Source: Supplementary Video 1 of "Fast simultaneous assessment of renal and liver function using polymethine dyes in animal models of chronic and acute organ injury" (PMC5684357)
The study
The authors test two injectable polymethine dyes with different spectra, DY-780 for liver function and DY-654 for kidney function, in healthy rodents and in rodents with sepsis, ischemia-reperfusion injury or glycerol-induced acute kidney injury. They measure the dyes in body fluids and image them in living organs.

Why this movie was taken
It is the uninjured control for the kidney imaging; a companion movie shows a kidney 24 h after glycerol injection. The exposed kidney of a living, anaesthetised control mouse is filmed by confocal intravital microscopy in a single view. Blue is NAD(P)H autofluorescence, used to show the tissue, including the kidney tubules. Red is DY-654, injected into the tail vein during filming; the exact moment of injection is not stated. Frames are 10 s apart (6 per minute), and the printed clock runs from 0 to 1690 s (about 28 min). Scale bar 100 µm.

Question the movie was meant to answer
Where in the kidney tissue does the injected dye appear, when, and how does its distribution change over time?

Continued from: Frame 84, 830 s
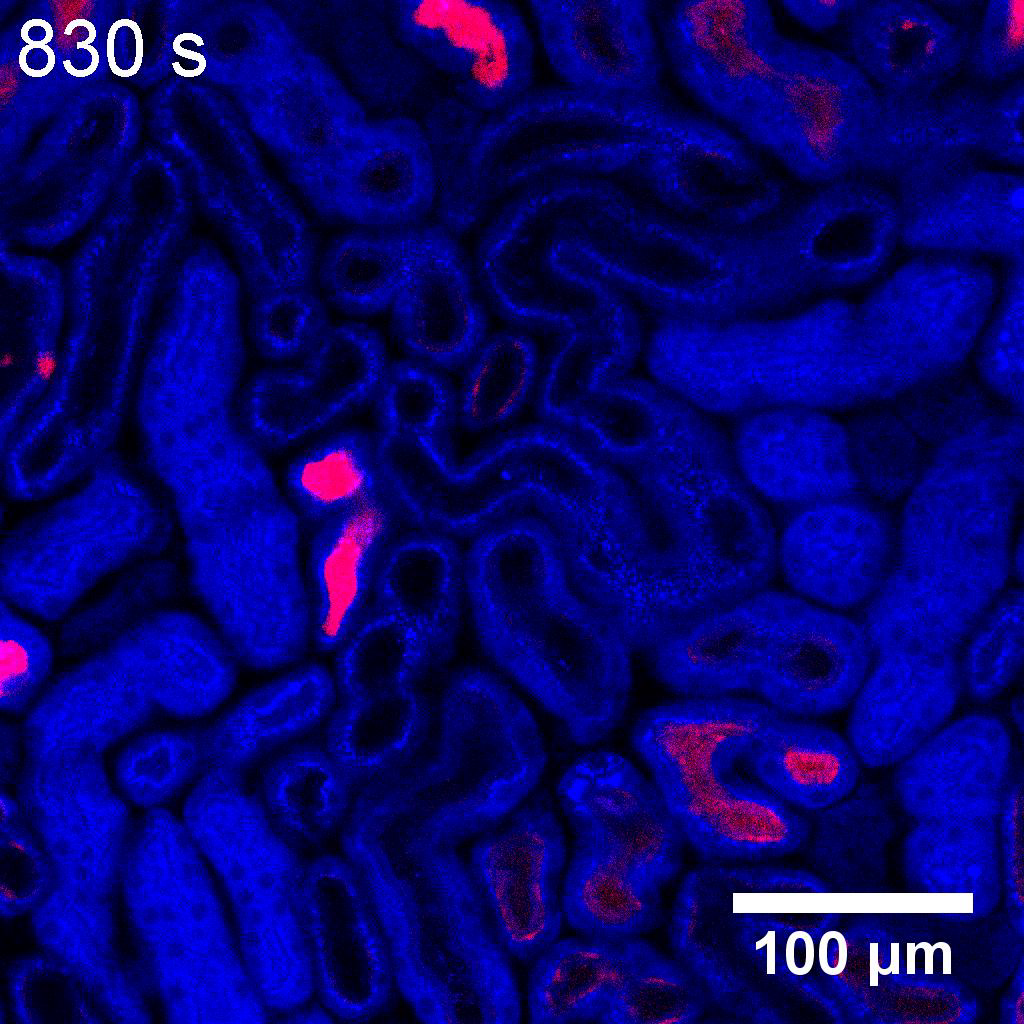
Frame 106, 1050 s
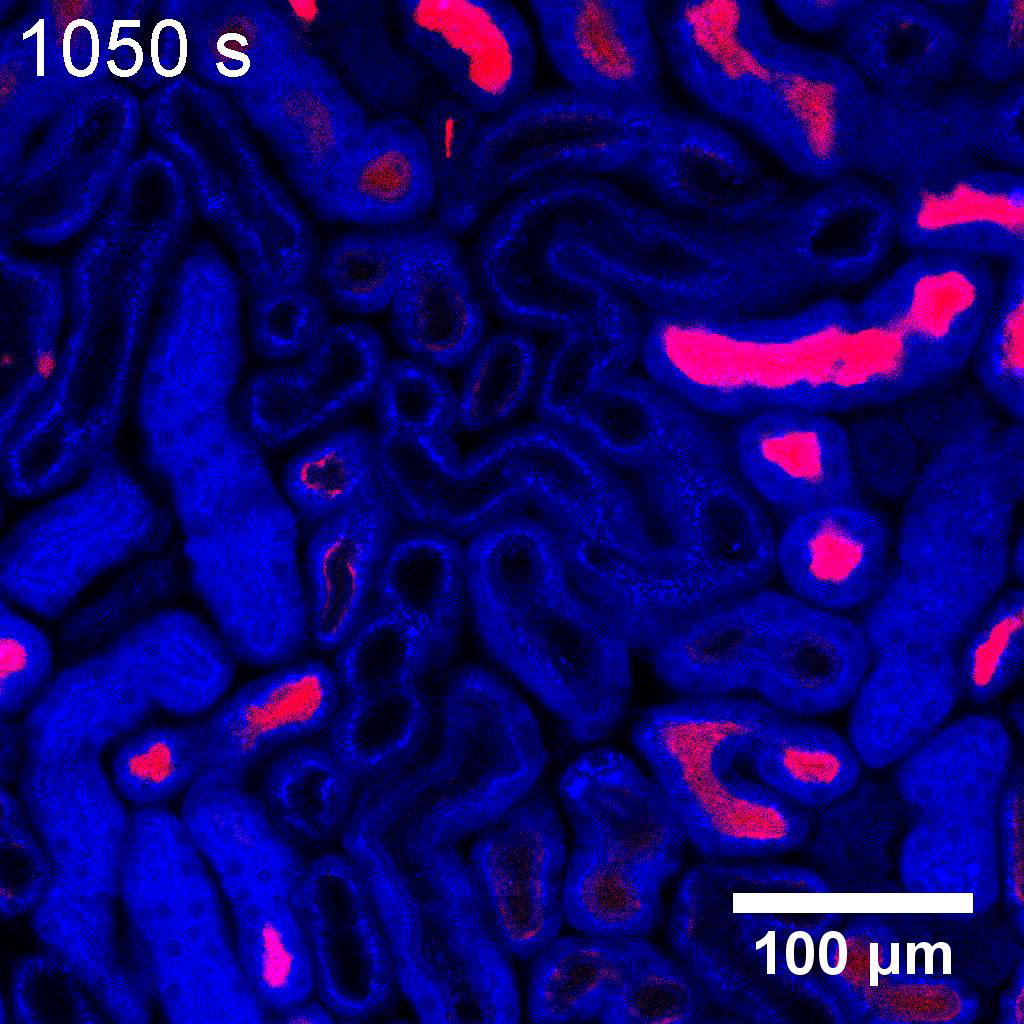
Another group of closed nephron segments is opening to stored DY-654. The long broad tubule at the right begins to fill from its right end at 880 s and holds a wide, dense column along its whole length by 890 s. The two round profiles below it fill at 910-920 s and a right-edge profile at about 960 s, perhaps successive cuts through one winding tubule. A broad tubule at the lower left opens separately from about 920 s. Abrupt filling with no visible plasma dye favours displaced old filtrate over secretion; these columns then persist, so flow there probably stalls.

The slim pair has emptied to rims at 850 s, two profiles farther down are full at 860 s, and these are clear by 890 s, possibly one slug moving onward. The lower profiles then regain dye from about 920 s, suggesting slow resupply and concentration.

Haze also builds again in the open broad tubules, the U-shaped tubule and the slim pair to about 1020-1040 s, and it is already falling in several by 1050 s. This repeats the shared cycles of gradual gain and quick loss. Other broad tubules remain closed, and cell bodies show no clear uptake.

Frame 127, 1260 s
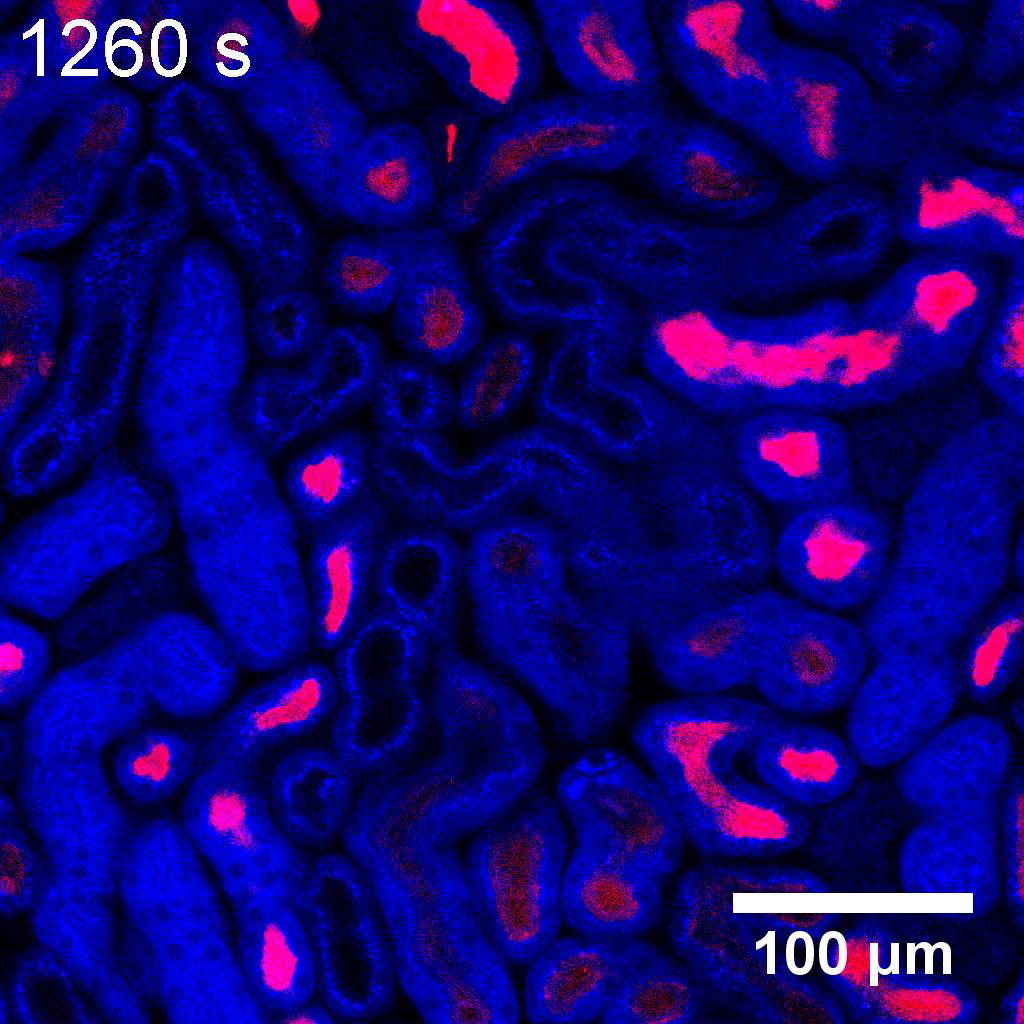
The open nephrons pass through another shared cycle, diluting and then concentrating their residual DY-654, probably because flow rises and then slackens while water reabsorption continues. By 1080 s the U-shaped tubule fades, the lower-left slim profiles thin toward rims and haze falls in many broad lumens. Dye then returns gradually but not all at once: in the lower-left slim profiles and the slim pair left of centre from about 1120 s, in the U-shaped and lower-edge tubules by 1160 s, and in the upper broad tubules later. The slim pair changes from rims to dense columns by 1220 s, and by 1260 s haze reaches lumens that were dark, including the arched tubule above the hairpin.

With no visible plasma dye, fresh filtrate is an unlikely source; stored dye from upstream may contribute. The near-synchrony of the loss suggests a common drive such as perfusion pressure. A slight focal shift by 1260 s hides some lumens but cannot explain the earlier steady rise. Because both slim groups now refill over the same period, my idea of one slug passing between them is weaker.

Separately, one lower-left broad tubule gains a compact dyed patch by 1100 s. Its long closed neighbours remain dye-free, and cell bodies show no clear uptake.

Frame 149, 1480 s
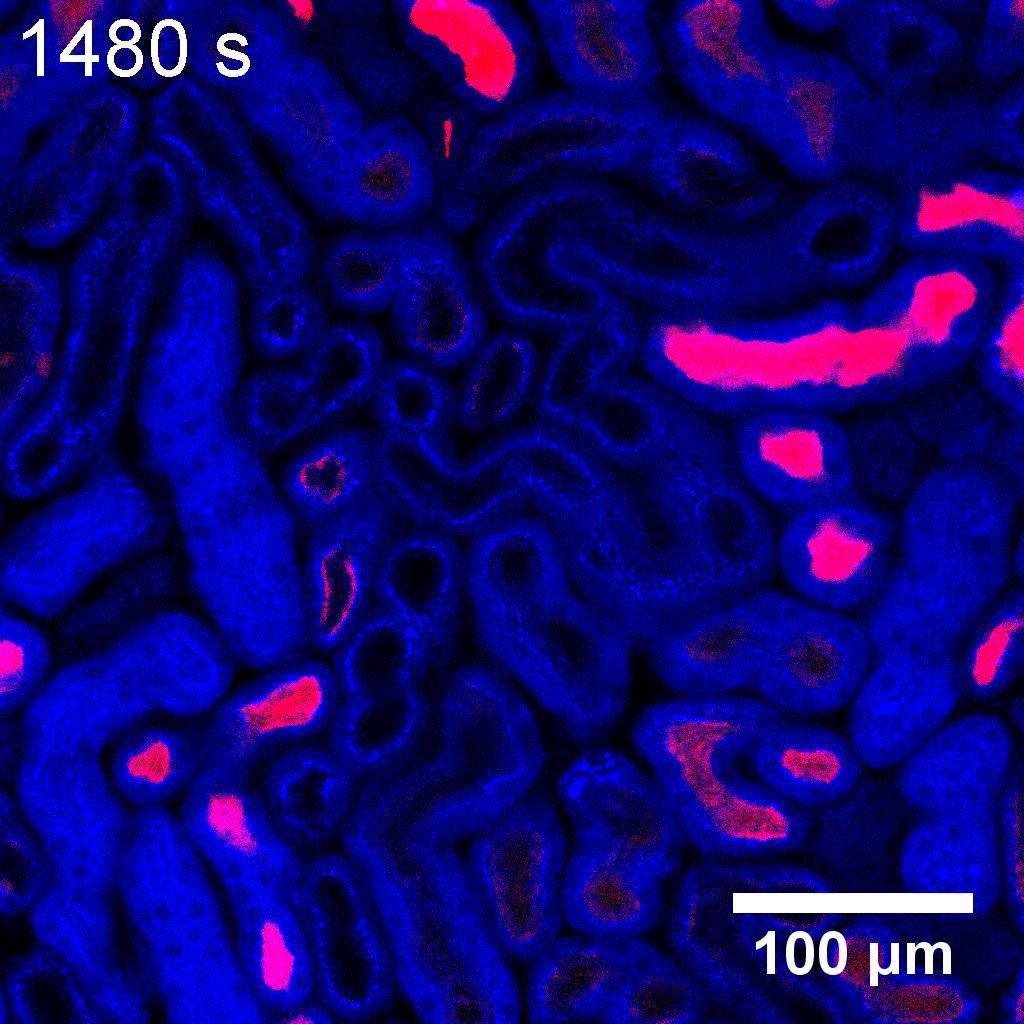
Flow has flushed the open nephrons again, ending the shared concentrating phase. Residual DY-654 is still building up at 1300 s, but by 1330 s most hazy upper lumens are nearly dark, with only sparse apical dye. The U-shaped tubule and its neighbour follow by 1370 s, leaving rims, then slowly regain dye. Gradual gain and rapid loss fit intermittent flow, with water reabsorption concentrating dye during slack periods.

The slim pair left of centre empties to rims by 1330 s while the next profile down widens around dense dye, then clears by 1370 s. After partial refilling at 1440 s, the same order begins again by 1480 s. This repeat revives the idea I weakened at 1260 s, that one slug passes downward through connected segments, although the connection is unseen.

The long column at the right and the round profiles below it barely change, so that nephron probably remains stalled. Several broad tubules stay closed and dye-free, and cell bodies show no clear uptake.

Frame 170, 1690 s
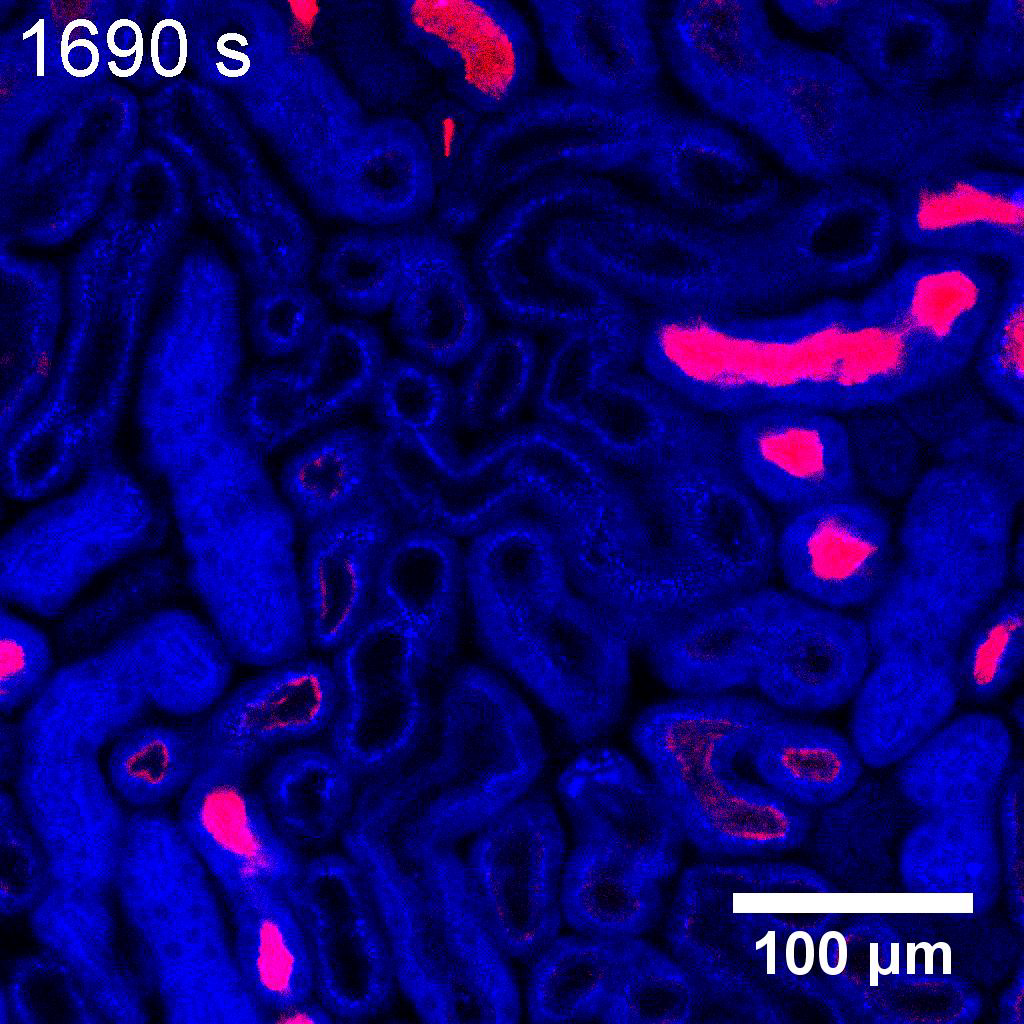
The open nephrons are now mostly washed clear of DY-654, and the store that kept refilling them seems to be running out. By 1520 s the two lower-left slim profiles have emptied to rims, completing the sequence that began at 1480 s. Only a slight haze returns at 1660 s, gone again by 1690 s, and the slim pair's rims thin, consistent with weak, reversible apical retention. The upper hazy lumens and the U-shaped tubule also fade by about 1550 s and stay dilute, unlike after earlier flushes.

Just after the two profiles clear, the dyed column below them widens by 1550 s, and a faint dyed link reaches toward the next column by 1580 s. Fluid is probably distending this tubule, although a connection to those above is unseen. The top tubule dilutes, then partly regains dye.

The long right-hand column and its round neighbours remain stalled, and several closed tubules never visibly received dye, so flow is uneven even in this control, perhaps because of anaesthesia or surgical exposure. Without clear uptake into cell bodies, the movie favours filtration and luminal transit.

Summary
In this control cortex, blood brings DY-654 to the nephrons, and tubular fluid probably then carries it through their lumens after filtration. Dye was undetectable at 0–10 s, entered peritubular capillaries at 20–30 s, and formed intense luminal patches by 40–50 s. Peritubular dye, probably including interstitial dye, then stayed nearly level from 100 to 140 s and washed out abruptly, to about 15% by 180 s and almost nothing by 200 s. During that washout, slim tubules with apical granular bands filled at 150–160 s and cleared within 10–20 s. Dense luminal dye remained afterwards, which water reabsorption and slow flow would explain.

From 340 s, open lumens cleared in waves, and broad tubules opened at different times around dense columns, mainly from 360 to 980 s. Residual dye then built up and was flushed repeatedly, with maxima near 480, 640, 790, 1020, 1300 and 1480 s. By 1690 s most open tubules were nearly clear, although some columns persisted and several closed tubules never visibly received dye. Flow was therefore uneven and intermittent. Epithelial cell bodies showed no clear uptake.

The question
DY-654 appears first around the tubules, at 20–30 s, then in lumens, convincingly by 50 s; it leaves the peritubular space mainly between 150 and 200 s while persisting in lumens for the rest of the movie. The 150 s frame shows both compartments, 300 s shows luminal dye with almost none around tubules, and 830 and 1690 s show selective clearance and late filling.

The movie answers where and when clearly for tissue compartments, but only partly for renal handling. No glomerulus is visible, nephron connections are unseen, the densest columns saturate the display, and the unknown injection time prevents measuring delay. Segment identities are uncertain: the dimmer slim tubules may be early proximal and the bright broad ones later proximal, since strong autofluorescence marks S2 in mice [PMC12128961]. The pattern favours filtration and transit, but does not exclude secretion, for which S2 cells carry the transporter OAT1, or weak uptake.

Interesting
1. Nephrons switch between stalled and flowing states, often nearly together (340 and 1330 s). From 480 s the maxima of residual dye are about 150–280 s apart, slower than the 0.02–0.05 Hz tubuloglomerular feedback and roughly 0.01 Hz oscillations recorded in rat kidneys [PMC2670312]. Episodic emptying is fairly certain; its cause is not. Blood pressure, anaesthesia or surgical exposure could contribute. Faster imaging of a freely filtered tracer with arterial pressure recording, with and without furosemide, could test this.

2. Capillary washout and the first tubular slugs begin together at 150 s, in the same lower-central area where dye first arrived. A transient slowing of local blood flow, followed by recovery, could explain the dye plateau, the stored concentrated fluid and the dilute flush, with moderate confidence. A long-lived plasma label with red-cell velocity measurements would show whether capillary flow stops and restarts before each flush.

3. Dye rims outlast luminal clearing in some tubules, as at 1690 s. Reversible apical binding is plausible, with moderate confidence; residual fluid is possible. Co-injected inulin, segment markers and higher-resolution washout imaging could distinguish them.

